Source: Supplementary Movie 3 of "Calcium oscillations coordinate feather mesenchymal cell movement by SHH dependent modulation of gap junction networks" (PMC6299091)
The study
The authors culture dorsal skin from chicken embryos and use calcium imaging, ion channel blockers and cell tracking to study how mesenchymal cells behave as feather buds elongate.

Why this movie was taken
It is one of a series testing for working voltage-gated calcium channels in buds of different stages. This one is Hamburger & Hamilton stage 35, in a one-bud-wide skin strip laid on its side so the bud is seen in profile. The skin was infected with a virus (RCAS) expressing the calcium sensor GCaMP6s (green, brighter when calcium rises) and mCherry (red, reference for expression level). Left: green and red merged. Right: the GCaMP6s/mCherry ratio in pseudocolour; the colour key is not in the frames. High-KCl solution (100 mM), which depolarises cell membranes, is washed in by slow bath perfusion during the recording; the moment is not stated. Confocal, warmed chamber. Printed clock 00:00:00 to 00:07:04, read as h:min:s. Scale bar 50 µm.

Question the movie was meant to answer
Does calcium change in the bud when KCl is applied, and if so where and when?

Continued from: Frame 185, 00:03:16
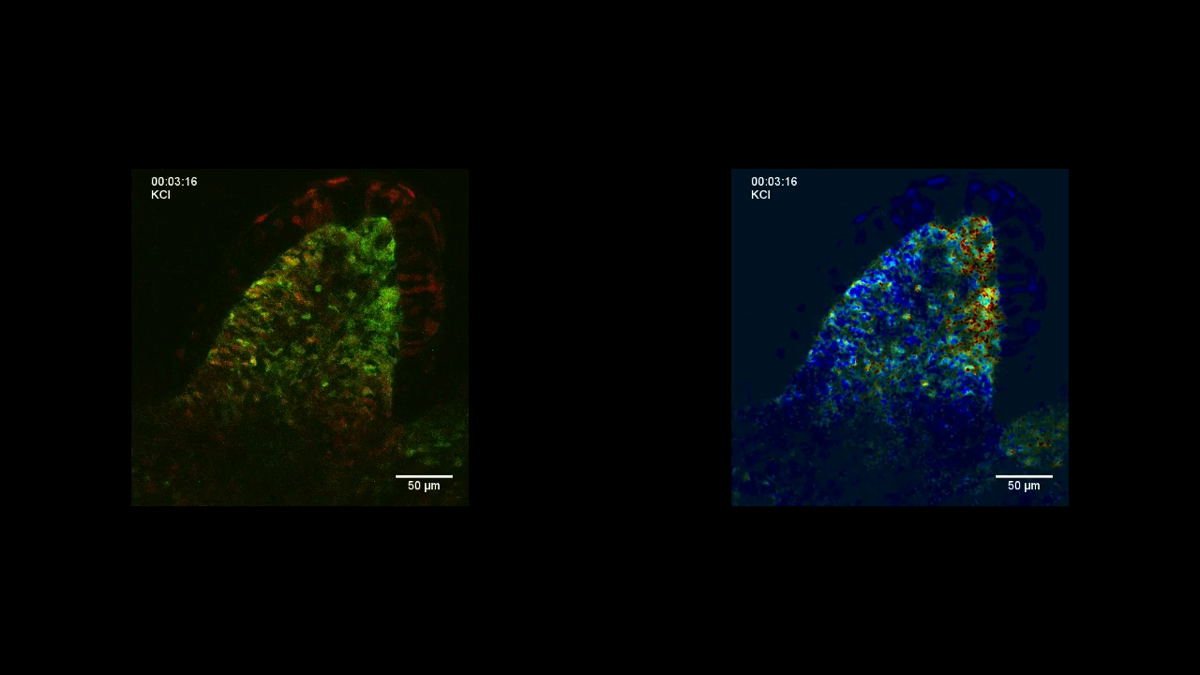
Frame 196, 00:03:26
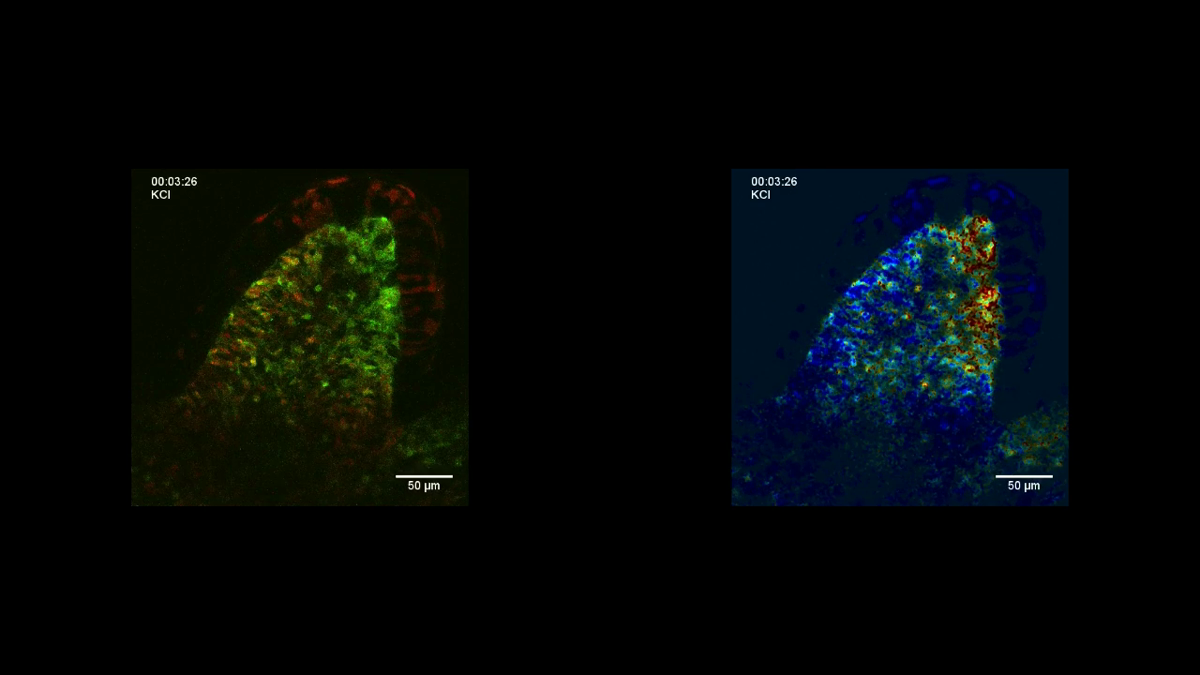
The response is shifting from recruiting new cells to strengthening those already active, mostly posterior ones. From 3:16 to 3:26 the GCaMP6s/mCherry ratio still rises along the posterior margin, from under the tip to the lower third, and GCaMP6s itself brightens there. The slower regions also keep climbing: the upper core around the persistently high cell gains over a tenth and the posterior mesenchyme near the base about a fifth, so cells there do respond, later and more weakly. Fewer channels, or potassium reaching deep tissue late, could explain this.

Anterior and anterior mid-core cells no longer gain together, and some patches fade slightly while posterior cells climb. Their calcium entry may now be matched by pumping, or their voltage-gated channels may be inactivating under sustained depolarisation. The fade is small, so a plateau is the safer reading. A mere potassium delay would predict anterior cells catching up, so the widening gap favours a real difference in channel number or calcium handling, though it does not prove it.

The conspicuous cell in the lower core is still climbing, a sustained response rather than a brief spike. The epithelium remains low.

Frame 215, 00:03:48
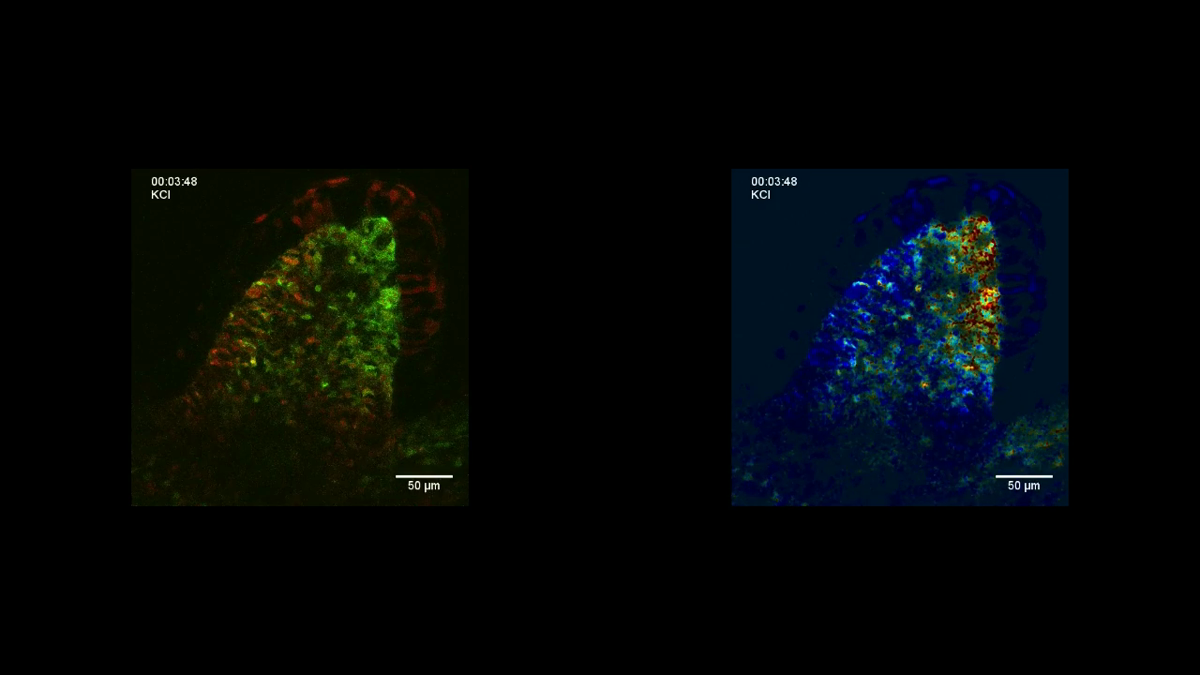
The bud is separating into different calcium time courses while KCl is still marked as on: anterior mesenchyme is recovering, whereas the cells under the tip hold their rise. Across the anterior side and adjoining core, the GCaMP6s/mCherry ratio has fallen gradually since about 3:25, losing roughly a fifth to a quarter of its gain, with GCaMP6s dimming over persistent mCherry. I had preferred a plateau there, but this is now a real decline. With no sign of washout, the likely cause is voltage-gated channels inactivating under sustained depolarisation while pumps clear calcium.

Posterior cells remain highest but no longer act as one. The upper and lower posterior margin rise a little further until about 3:30–3:35 and then begin to fall, the lower part first, while the ratio under the tip hardly changes. There, entry roughly balances removal, probably through more channels, slower inactivation or weaker clearance. The upper core crests near 3:30, so late starters also peak late. Isolated cells, including the lower-core one and a few at the anterior edge, stay raised among dimmer neighbours, so decay also varies cell by cell. The skin behind the base weakens slightly, and the epithelium remains low.

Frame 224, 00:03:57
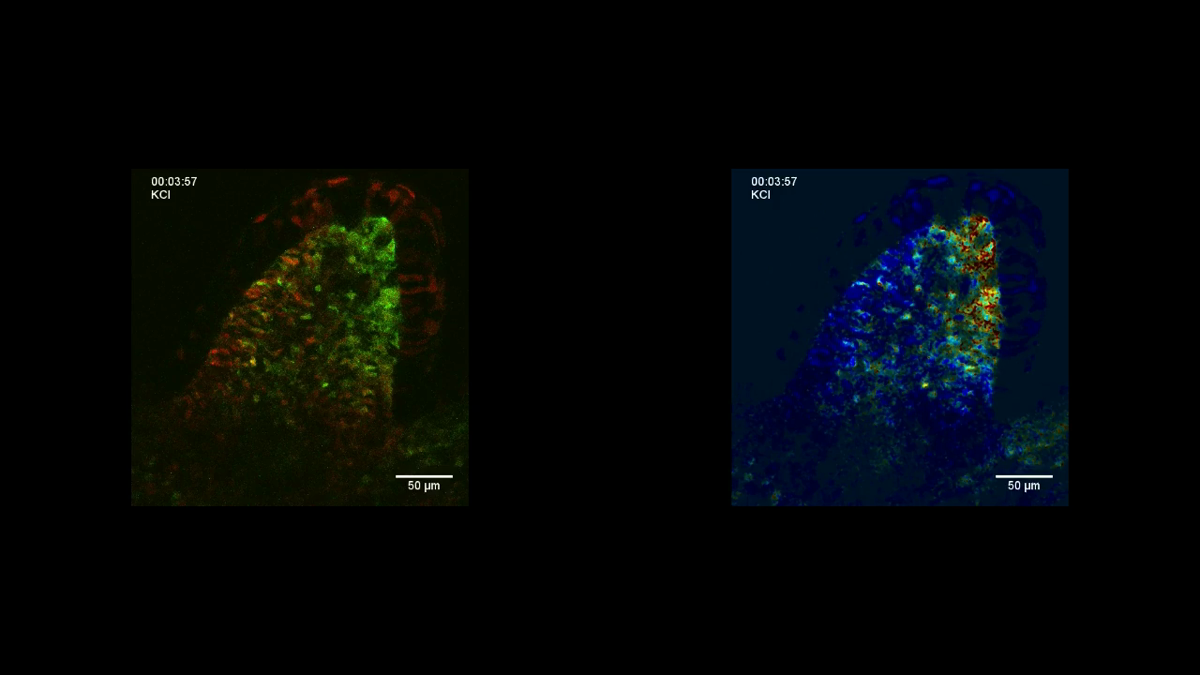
The fall in calcium is now spreading up the posterior mesenchyme, leaving only the cells under the tip near their plateau. Over about nine seconds the high GCaMP6s/mCherry band retreats from its inner edge and lower end, leaving two strong clusters, one under the tip and one on the upper posterior margin. GCaMP6s softens in the lower posterior cells while mCherry persists, so bleaching or loss of cells is a poor explanation.

The decline spares the tip cluster longest. Load alone does not explain this, since the upper margin rose at least as far and is already falling, so voltage-gated channels under the tip may inactivate more slowly, or its cells may clear calcium more slowly; saturation of the sensor could also hide an early fall there. KCl is still marked as on, so channel inactivation with continued pumping remains likelier than washout.

Anterior mesenchyme keeps sinking but still holds more than half of its gain, with a few edge cells brighter. The lower-core cell stays raised, so recovery is still cell by cell, and the epithelium remains low.

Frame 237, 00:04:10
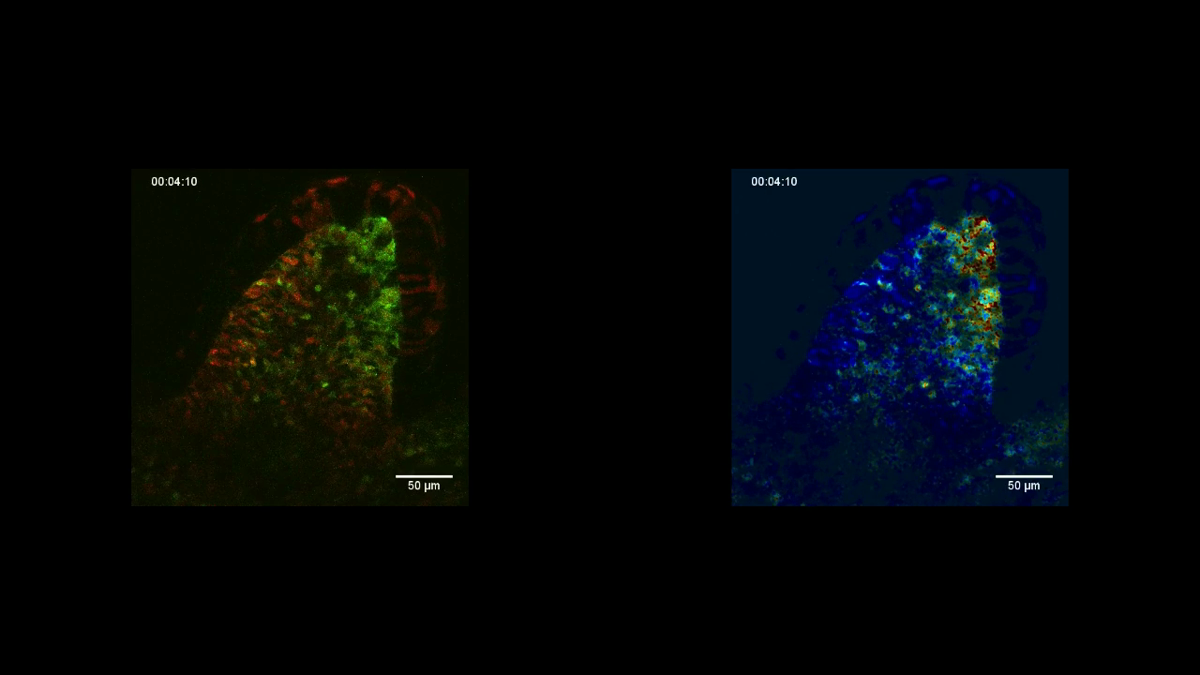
The bud keeps recovering slowly, and the KCl label has now gone, between 4:00 and 4:04, so it marked two minutes of perfusion. The GCaMP6s/mCherry ratio shows no sudden drop as the label disappears. The response took nearly a minute to appear after the label came on, so the mesenchyme is probably still bathed in raised potassium. The decline also began before the label went off, so I still favour channel inactivation plus continued pumping for its start. From here, however, washout can increasingly contribute.

Posterior cells under the tip and on the upper margin remain highest, though their clusters thin, and the lower posterior mesenchyme and adjoining core sink further. Anterior cells and the mid-core are only about halfway back to rest: they look quiet beside the posterior clusters, but their ratio is still roughly two and a half times its resting level. A few anterior-edge cells and the lower-core cell stand above them. Sustained entry or slow clearance could explain these holdouts; a later fall as potassium leaves would favour entry, without proving it. The skin behind the base weakens further, and the epithelium remains low.

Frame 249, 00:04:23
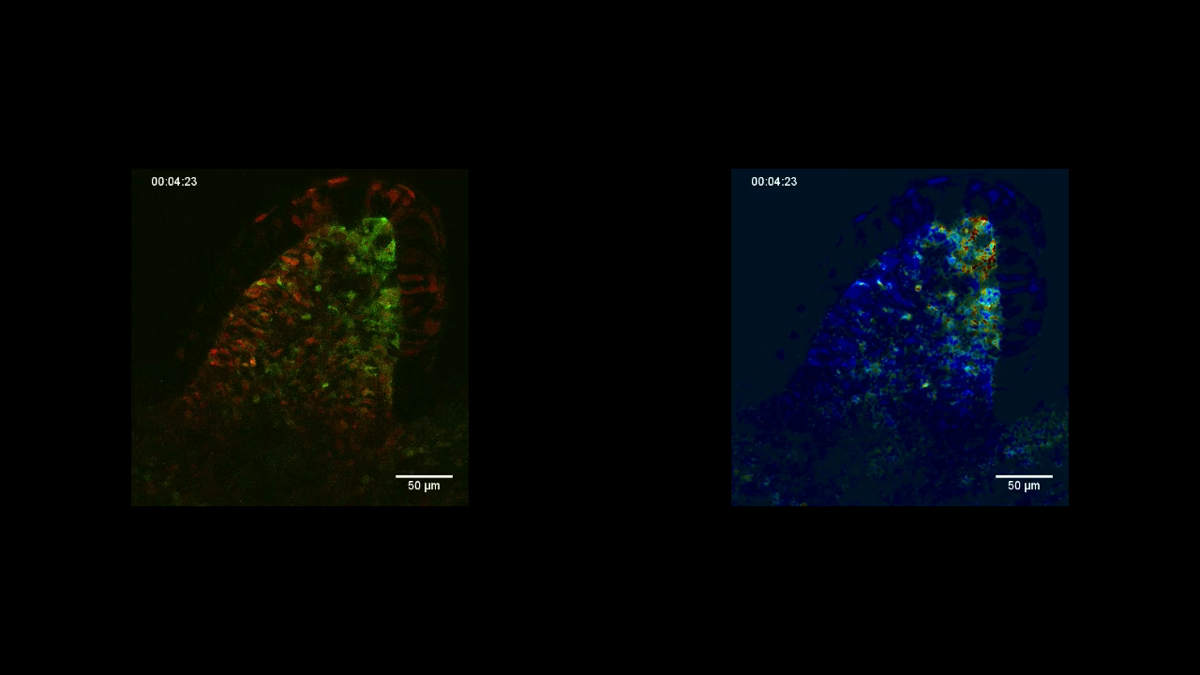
The cells under the tip are now clearing calcium too, so recovery has reached the last stronghold of the posterior mesenchyme. The GCaMP6s/mCherry ratio falls gradually over about 13 seconds. Cells on the upper posterior margin lose most of their highest values, while those under the tip thin out but remain the bud's highest. The large, well-labelled posterior cell also drops as its GCaMP6s softens, so this is a real calcium fall rather than noise from dim mCherry.

The tip cluster, which had barely moved while KCl was marked on, has fallen about three times faster since the label went off. That timing would fit potassium beginning to leave and channels there closing, but inactivation finally catching up is equally possible, because the rest of the posterior margin was already declining and shows no such clear change of pace. Cells under the tip recover after the upper margin although their rise was no larger, so a bigger calcium load alone cannot explain the delay.

A few anterior-edge cells and the lower-core cell stay raised, so clearance remains uneven. The persistently high cell hardly takes part in the recovery, which keeps damage or debris likely. The epithelium remains low.

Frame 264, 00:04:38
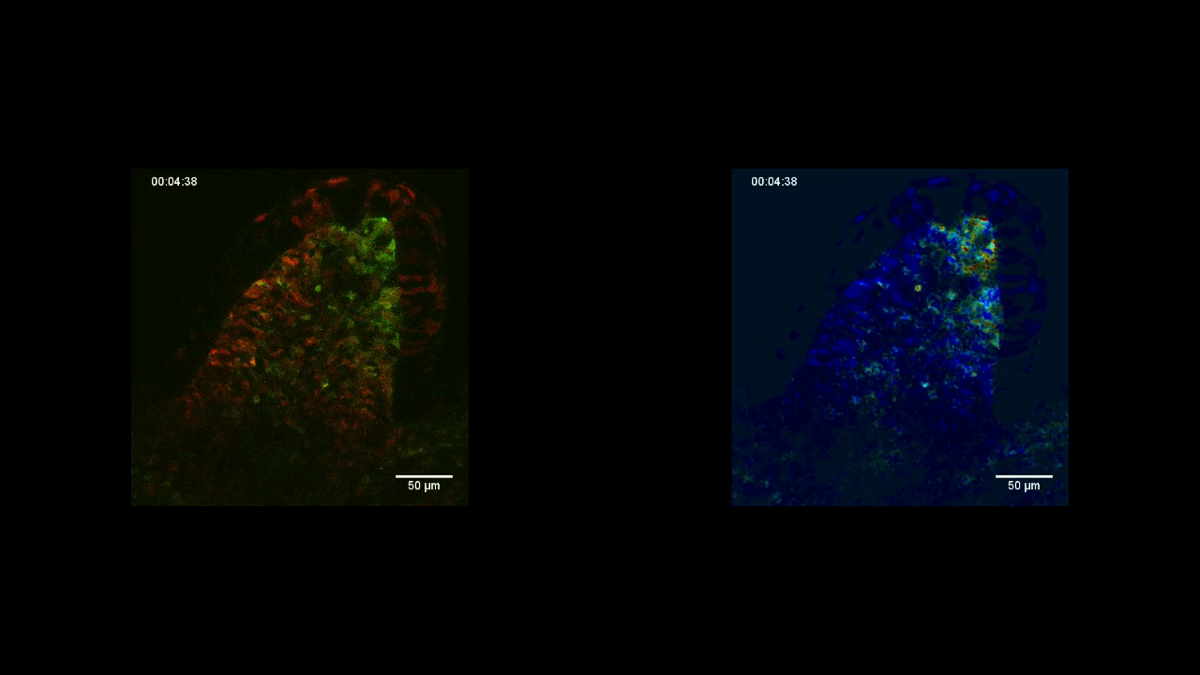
The mesenchyme keeps clearing calcium, and the isolated holdouts are now recovering as well. The lower-core cell, raised since about 3:00, has been falling steadily since about 4:10 and by 4:38 has lost nearly half of its GCaMP6s/mCherry gain, while anterior-edge and mid-core cells fade further toward baseline. Their high calcium was therefore at least partly reversible, which argues against lasting damage. The persistently high cell in the upper core still holds its ratio, and so remains the exception.

Posterior cells also decline, gradually and without a step. The cluster on the upper posterior margin thins and passes half-recovery; the one under the tip softens but stays highest.

This is roughly 35 seconds after the KCl label went off. Given the nearly one-minute lag at onset, falling potassium may be starting to close channels in the holdouts, as calcium entry would predict, but slow inactivation with continued pumping explains the timing equally well. The epithelium remains low.

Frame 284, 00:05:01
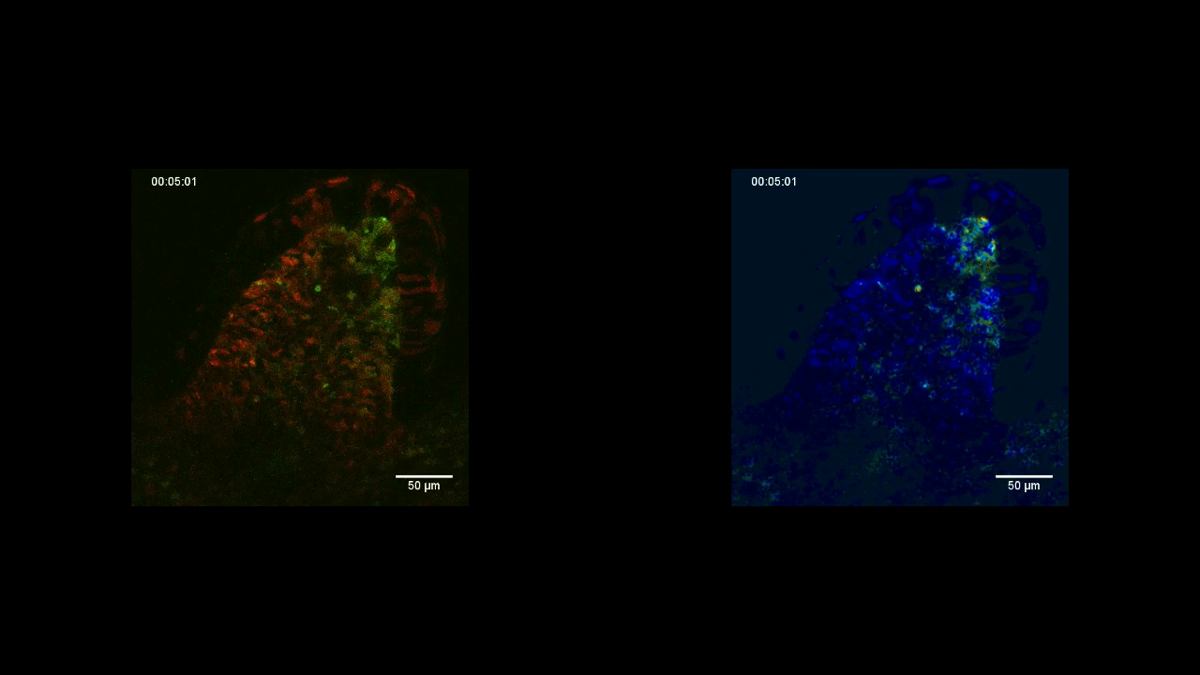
The posterior mesenchyme is still clearing calcium, and the pace stays slow and uneven. Over about 23 seconds the GCaMP6s/mCherry ratio drifts down without a step: cells along the posterior margin below the tip cluster lose most of their remaining raised values, while the cluster under the tip passes half-recovery and keeps only a few very high points. GCaMP6s dims there with mCherry still present, so this is real recovery.

By 5:01 the KCl label has been off for about a minute, roughly the lag at onset. Much of the anterior and lower posterior fall therefore probably preceded full potassium removal, which favours channel inactivation with continued pumping there, although partial washout could contribute, especially under the tip. No sudden loss of calcium yet marks channels closing together.

Two small anterior-edge spots and the lower-core cell remain raised, the latter still with nearly half its gain, so some holdouts are slow. The persistently high cell, steady until now, has begun to dim by roughly a quarter in GCaMP6s, but stays far above its neighbours, and the epithelium remains low.

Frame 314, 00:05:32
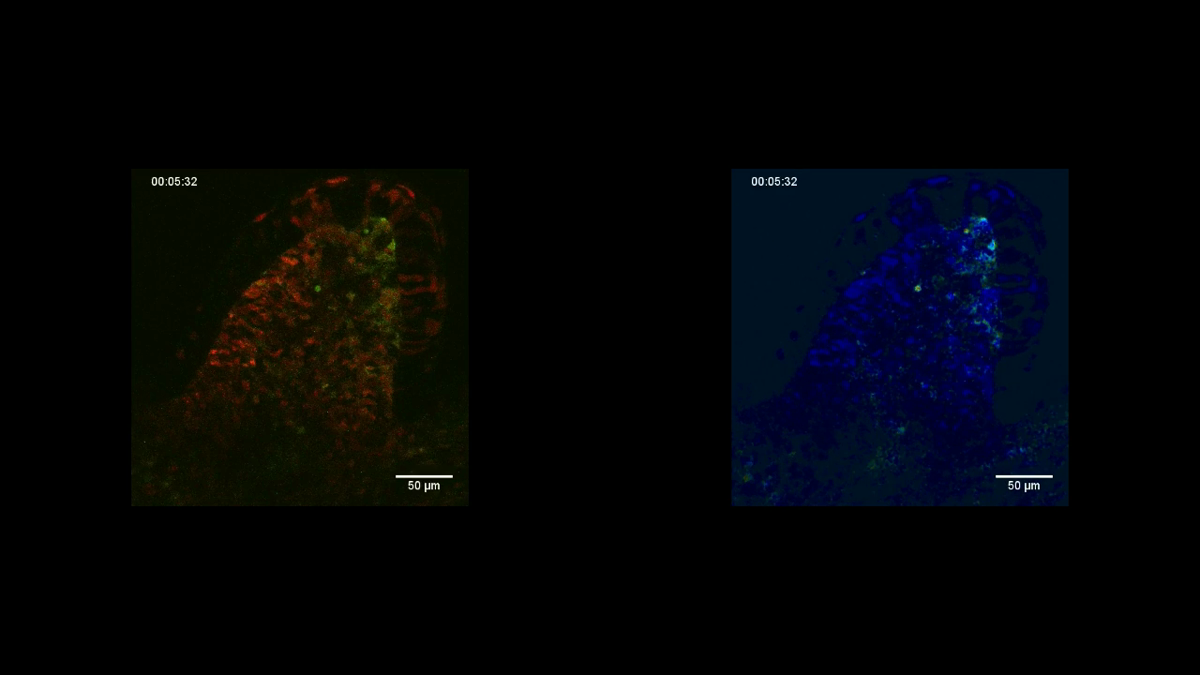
The posterior mesenchyme is well into its recovery, with calcium clearing even from the cluster under the tip. Over about 30 seconds that cluster's GCaMP6s/mCherry ratio falls gradually from its inner side, leaving mainly a narrow rim of raised cells along the posterior edge. GCaMP6s dims there while mCherry persists. The weaker band below also breaks into scattered patches.

The KCl label has now been off for about 90 seconds, longer than the onset lag, so falling potassium probably helps close the remaining channels. Yet the decline shows no step, so washout, slow inactivation and continued pumping cannot be separated.

The anterior-edge spots fade, and the lower-core cell keeps falling but still holds about a quarter of its gain, so these holdouts were slow rather than permanently overloaded. As its neighbours dim, a compact spot near the tip stands out again, probably the one seen before KCl; with responding cells all around it, the movie cannot tell whether it joined the response. The persistently high core cell is dimming too, its GCaMP6s now down by about a third, long after its neighbours recovered, so it still does not follow the KCl response. The epithelium remains low, without a delayed rise.

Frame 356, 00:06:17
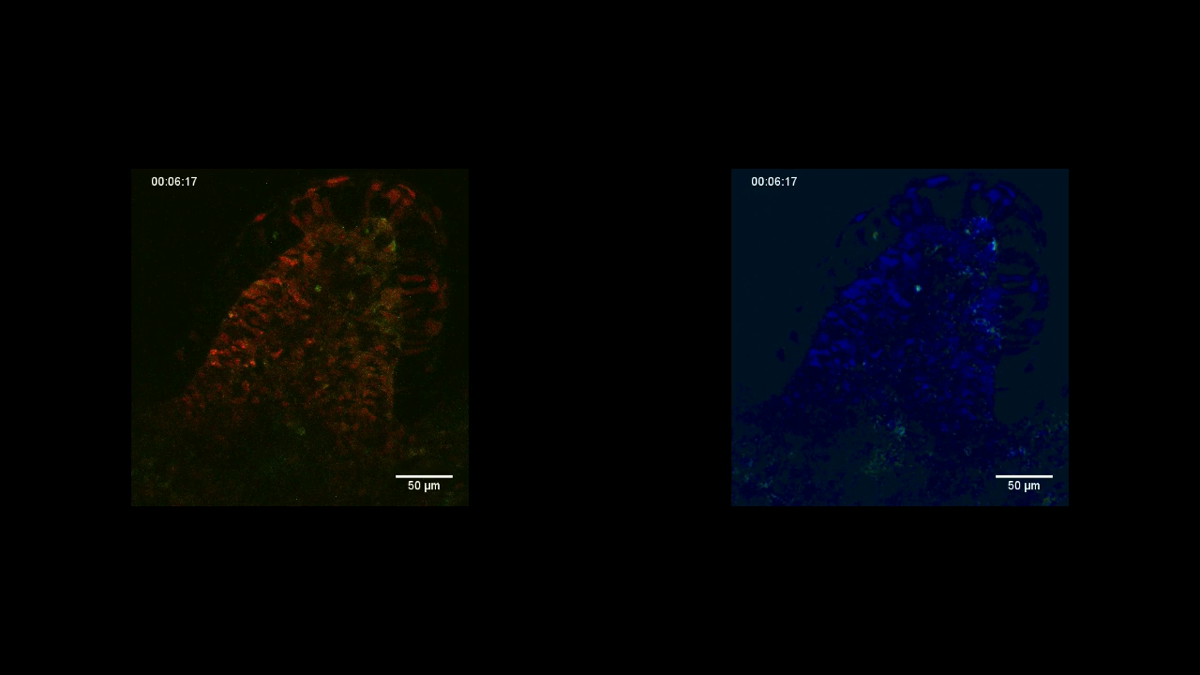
The posterior mesenchyme has nearly completed its recovery, leaving only remnants of the KCl response. Over 45 seconds the GCaMP6s/mCherry ratio falls gradually: the cluster under the tip shrinks to a few points, the strongest still on the posterior edge, and the band below thins to faint fragments. The lower-core cell is close to rest but still slightly raised. With KCl marked off for over two minutes, membranes have probably largely repolarised while pumps clear the remaining calcium, although the smooth decline still cannot separate washout from channel inactivation. The persistently high cell has now lost about half of its original GCaMP6s, and the compact spot near the tip dims too, so slight focal drift or bleaching may exaggerate the last part of the fall; alternatively, the high cell may be slowly regaining control of its calcium or losing its sensor.

Single core and anterior-edge cells flicker briefly, possibly a return to the weak activity seen before KCl. In the epithelium on the anterior side of the tip, one small spot appears by 6:07 and strengthens by 6:17. It could be a local calcium rise, a damaged cell or debris; its isolation argues against a delayed epithelial response to KCl.

